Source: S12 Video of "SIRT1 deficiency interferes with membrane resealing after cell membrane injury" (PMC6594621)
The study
The authors ask whether the protein deacetylase SIRT1 has a role at the plasma membrane of muscle cells, using muscle-specific SIRT1 knockout mice and laser wounding of cultured mouse C2C12 cells.

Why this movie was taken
It is the treated half of a pair (control: PBS, S11 Video) testing C2C12 cells differentiated into myotubes. The cells were treated with 10 mM nicotinamide (NAM), a SIRT1 inhibitor. Green is FM1-43, a membrane-impermeable fluorescent dye present in the medium, used to follow dye entry through a damaged membrane. The red cross marks the laser injury point. A 1 x 1 µm area was irradiated at 405 nm five times over about 20 s. Single-panel confocal view, 100x objective. By the methods, images were taken every 5 s for 20 s before injury, during the injuries, and for 4 min afterwards. No clock or scale bar is visible in the first and last frames.

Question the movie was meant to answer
How do FM1-43 signal and the membrane at the injury site behave over time in a NAM-treated myotube after laser injury?

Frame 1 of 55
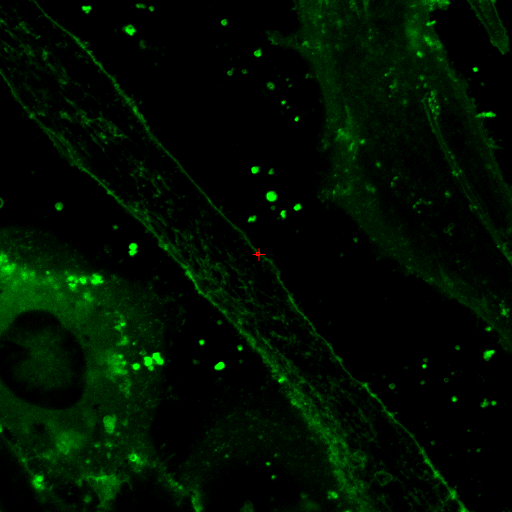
The target is a living myotube, a long muscle cell made by fusion of myoblasts, whose plasma membrane (sarcolemma) is still sealed. FM1-43 fluoresces when it inserts into lipid, and because it cannot cross an intact bilayer it mainly marks membrane open to the medium: here it traces both edges of the myotube as thin, continuous lines, with no bright patch at the marked injury point on one edge. The fine, mostly lengthwise threads inside are probably membrane infoldings such as developing T-tubules, or surface membrane caught in the optical section, though some dye may have been endocytosed.

Neighbouring cells differ. One large cell has diffuse cytoplasmic signal around a darker nucleus, plus bright vesicle clusters, consistent with earlier uptake, perhaps through endocytosis or a leaky membrane, so it is a poor baseline for the target.

The laser will open the sarcolemma and let dye reach internal membranes. In other muscle studies, calcium rushing in recruits dysferlin, annexins and vesicles that close such wounds within seconds to minutes; once sealed, dye accumulation should slow. The experiment asks whether this still happens with NAM, which inhibits SIRT1 but also other sirtuins and PARPs. Nothing here yet shows a repair defect.

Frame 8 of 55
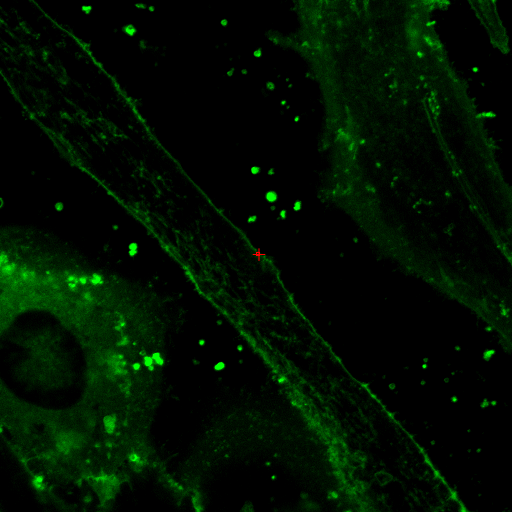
The sarcolemma has just been breached at the laser point and dye is starting to enter. Through frame 5 the myotube edge there stays a thin line over a dark interior. At frame 6 the little signal just inside the wound drops by nearly half, probably because the laser bleached dye already there. One frame later FM1-43 begins to brighten just beneath the edge, and by frame 8 that small patch shines about 2.5 times its starting level. The leak therefore follows the first visible laser effect within about 5 to 10 s, if imaging kept to the 5 s schedule.

The likely process is dye passing through a small breach and brightening as it inserts into the nearest internal membranes, which keeps the first signal local. Local membrane ruffling or early vesicle gathering could add to it. The myotube's other edges and internal threads, and the neighbouring cells, hold nearly steady, which argues against general dye uptake. Wound size and resealing under NAM cannot yet be judged.

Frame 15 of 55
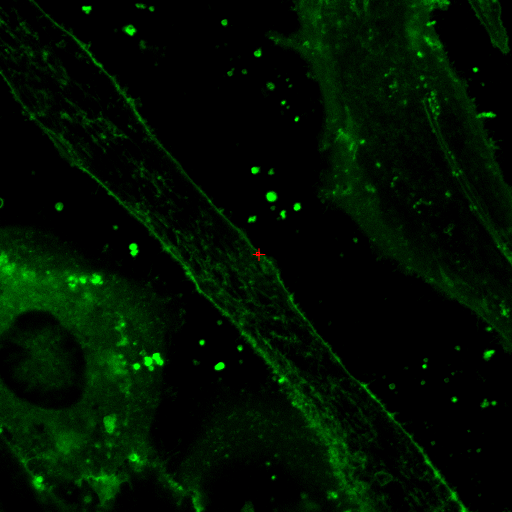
The injured sarcolemma is letting dye into the myotube, and the dye is spreading inward. The FM1-43 patch just inside the wound has more than doubled since frame 8, to about 5 to 6 times its pre-injury level. A soft signal now reaches most of the way to the opposite edge: it crosses mid-fibre around frame 11 and about three quarters of the width by frame 14. The cytoplasm facing the wound is about twice as bright as before injury, roughly 45 s after the first laser effect at frame 6.

This order, wound first and deeper membranes later, fits entry through a real breach. The new signal fills the dark gaps between the threads as well as brightening them, so dye is probably reaching fine internal membranes, which would bind it and slow its advance. A myotube segment well away from the wound stays unchanged, so a focus shift or general staining is unlikely to explain it. The outline holds, without blebbing. Dye gain has not stopped, so resealing under NAM is not yet evident.

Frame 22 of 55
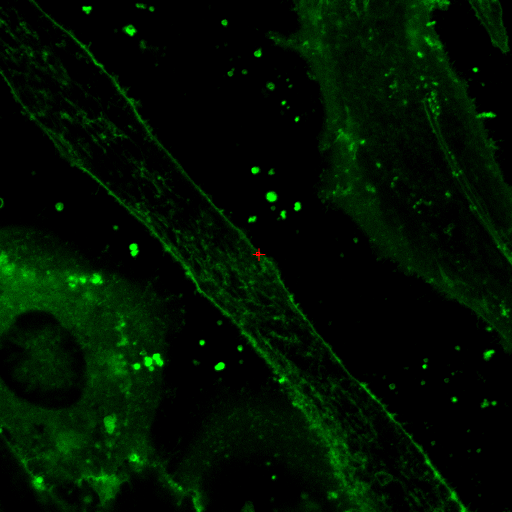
The myotube keeps taking up dye, about 80 s after the first laser effect. FM1-43 in the cytoplasm facing the wound is now roughly 2.7 times its pre-injury level, and the signal has reached the membranes along the opposite edge. It is also moving lengthwise, reaching about one fibre width along the myotube around frame 19. The patch beside the injured edge is still the strongest gain, but its growth is slowing.

A leak that stays open would produce this, as would a breach that has narrowed or closed while dye already inside redistributes from the patch to deeper membranes. The first is probably still contributing, because the patch and the deeper membranes gain together instead of one losing what the other receives. The distant part of the same myotube gains very little, and neighbouring cells change only slightly, so the rise belongs to the wound. The outline shows no blebbing or contraction that would suggest gross calcium overload. Dye entry has clearly outlasted the injury, so prompt resealing is not what this NAM-treated cell shows.

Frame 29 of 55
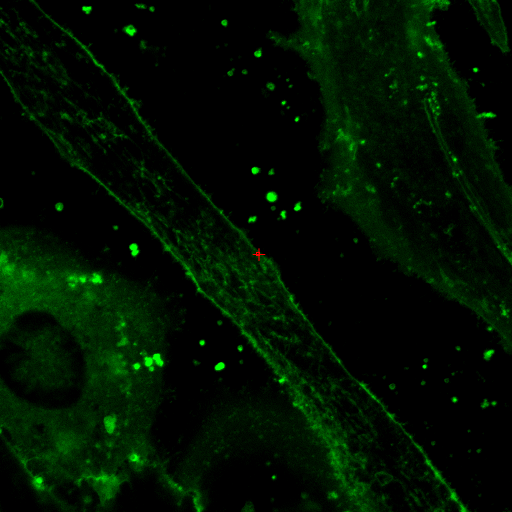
Dye keeps building up inside the injured myotube, but more slowly, about 115 s after the first laser effect. The cytoplasm facing the wound now shows roughly 3.2 times its pre-injury FM1-43 signal. The gain over this interval is a little under half that of the interval in which dye first crossed the fibre. The patch just inside the injured edge has almost levelled off, outshines most of the intact edge and has condensed into a few bright bodies.

Those bodies may be vesicles or folded membrane gathered at the wound, or damaged membrane that binds much dye; no repair protein is labelled to decide. A patch that levels while deeper membranes still gain could mean that the leak is narrowing, or that membrane at the wound is near saturation while dye passes further in. The sarcolemma keeps its outline, without blebbing or retraction. The barrier is therefore not grossly torn, yet dye accumulation in this NAM-treated myotube has not stopped.

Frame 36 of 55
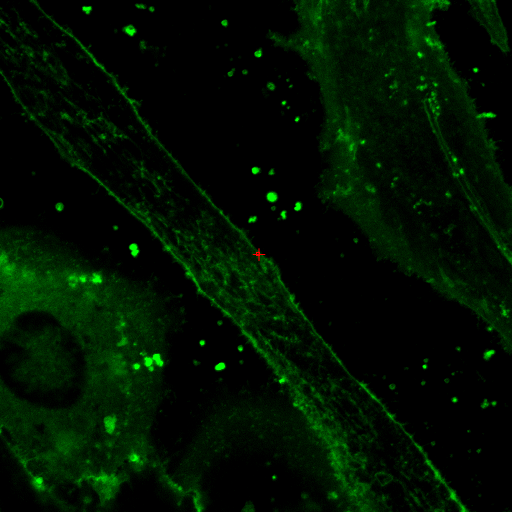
The injured myotube still gains dye, now about 150 s after the first laser effect. FM1-43 in the cytoplasm facing the wound has climbed to roughly 3.6 times its pre-injury level, and the zone of raised signal is lengthening along the fibre on both sides. The patch beside the wound holds nearly steady, so most of the new signal now appears away from it.

This fits dye moving on from the wound into membranes that are still unfilled, fed by a small remaining leak, by dye already inside, or by both. The dye-filled neighbour has lost about 15% of its diffuse signal since the start, so bleaching or a slight focus change is not making the myotube look brighter; it could hide some of the gain. The sarcolemma shows no late bulge, bleb or retraction. Damage stays local in form, but the long rise is not what fast closure of a small breach would give.

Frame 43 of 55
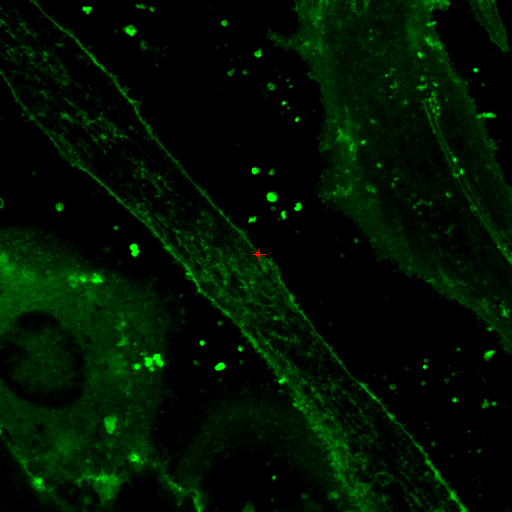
Dye accumulation in the injured myotube is slowing further but has not ended, about 185 s after the first laser effect. FM1-43 in the cytoplasm facing the wound is close to 3.8 times its pre-injury level, and the segments to either side of this zone continue to brighten. The patch just inside the injured edge gains slightly and keeps its bright bodies in place, so they are probably fixed membrane at the wound and not vesicles passing through.

The threads that were visible before injury can still be recognised beneath the added signal. This favours stable membrane, such as developing T-tubules or surface folds, with newly reached membranes now filling the spaces between them. A falling rate would follow from gradual closure, but also from internal membranes approaching saturation, and the dye alone cannot separate these. The sarcolemma holds its line without blebbing or retraction. The dye-filled neighbour is dimming slowly, which has no bearing on repair in the target.

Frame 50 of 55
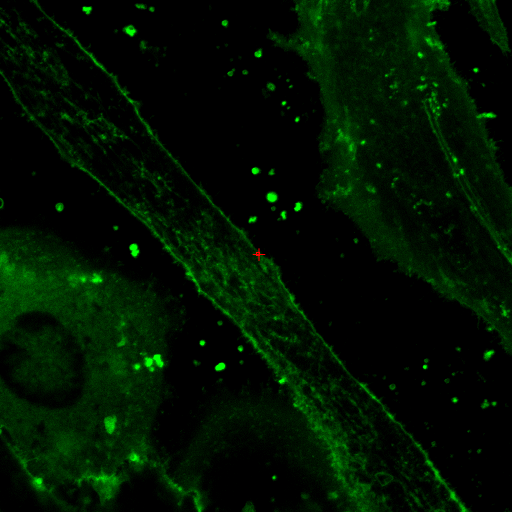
Dye in the region facing the wound is approaching a plateau, about 220 s after the first laser effect. Its FM1-43 signal, about four times the pre-injury level, rises only slightly over this interval, and the patch beside the injured edge no longer grows. Segments farther along the fibre still brighten slowly, consistent with dye spreading lengthwise from the zone around the wound, with some general gain in membrane staining.

In laser-wounded human myoblasts, a plateau in FM1-43 is taken as successful repair and an unabated rise as failure (PMC7432481). This myotube lies between the two: uptake lasted for minutes and then slowed. Late closure would give this curve, and so would membranes that have bound nearly all the dye they can. The edge neither bulges nor retracts.

The uninjured, dye-filled neighbour keeps its bright clusters nearly in place, which fits dye stored in late endosomes or lysosomes, although this movie has no marker to identify them.

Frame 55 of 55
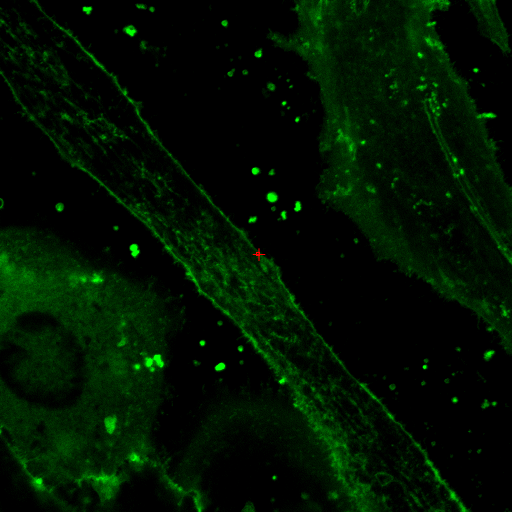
The injured myotube ends the movie loaded with dye around the wound and close to a local plateau, about 245 s after the first laser effect. FM1-43 facing the wound stays near four times its pre-injury level, and the patch inside the injured edge near eight times. The sarcolemma keeps its line without swelling or retracting.

Over the whole recovery, dye entered at the wound within 5 to 10 s, crossed the fibre in about a minute and then spread lengthwise. Half of the gain facing the wound came by about 75 s and 90% by about 160 s. The laser therefore did open the bilayer, and barrier function returned slowly at best. The late levelling may mean closure or saturated membranes.

In the paired PBS myotube, the injured edge dims when the laser strikes and then recovers, while the cytoplasm beside it gains no dye. The contrast fits slower resealing with NAM, but these are two cells and their wounds may differ in size. Because NAM also acts beyond SIRT1, other evidence must tie the effect to SIRT1.

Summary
A myotube's sarcolemma keeps FM1-43 in the medium. The dye fluoresces in lipid, so a wound shows as new signal on internal membranes until the hole closes or those membranes fill. In other muscle studies, incoming calcium drives closure by recruiting dysferlin, annexins and vesicles. Times assume the 5 s schedule and count from the first visible laser effect, at frame 6.

Before injury (frames 1 to 5), dye marks the myotube's edges and pre-existing internal threads. At frame 6 signal just inside the wound dips, probably by bleaching, and from frame 7 dye brightens just inside the injured edge. It crosses mid-fibre around frame 11 and reaches the opposite side by about frame 20, then spreads lengthwise. The cytoplasm facing the wound is about twice its starting brightness at 45 s (frame 15), 3.2 times at 115 s (frame 29) and four times at 245 s (frame 55). The patch beside the wound rises about eightfold and mostly levels by frame 25. These ratios are approximate, because the darkest signal is clipped. The myotube never visibly blebs or retracts.

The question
The movie answers this for one cell. In this NAM-treated myotube, dye enters at the wound, spreads through the facing fibre and keeps accumulating for minutes at a falling rate, while the injured edge keeps its line. A segment of the same myotube far from the wound gains only about 1.5 times, so focus drift or general staining cannot explain the local rise. In the paired PBS myotube the injured edge dims at the laser pulse and recovers, while the cytoplasm beside it gains no dye. This fits slower or less complete resealing with NAM. The late levelling could be closure or saturation of internal membranes, and the PBS wound may simply have been smaller. An effect of NAM needs many cells, and SIRT1 itself needs a more specific test.

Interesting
1. Dye takes about a minute to cross the fibre, starting at the wound, and fills the gaps between threads as well as the threads. Binding to fine internal membranes may slow it. Confidence is high for the spread and moderate for the cause. A water-soluble dye of similar size that does not bind membrane should cross faster.

2. The internal threads are labelled before injury and remain recognisable beneath the added dye, which suggests surface-connected membrane such as developing T-tubules. Confidence is moderate. Co-label with caveolin-3 or BIN1, or see whether a membrane-impermeant quencher in the medium dims them before injury.

3. In the uninjured neighbour across the gap from the wound, puncta along a paired linear structure change: additional bright spots are visible there by frames 29 and 36. This could be endocytic traffic along a cell border or process, meaning dye uptake without injury adds to the background. Confidence is low, since vesicles may simply enter focus. Imaging faster in three dimensions with Rab5 or Rab7 markers, with and without dynamin inhibition, would distinguish these.

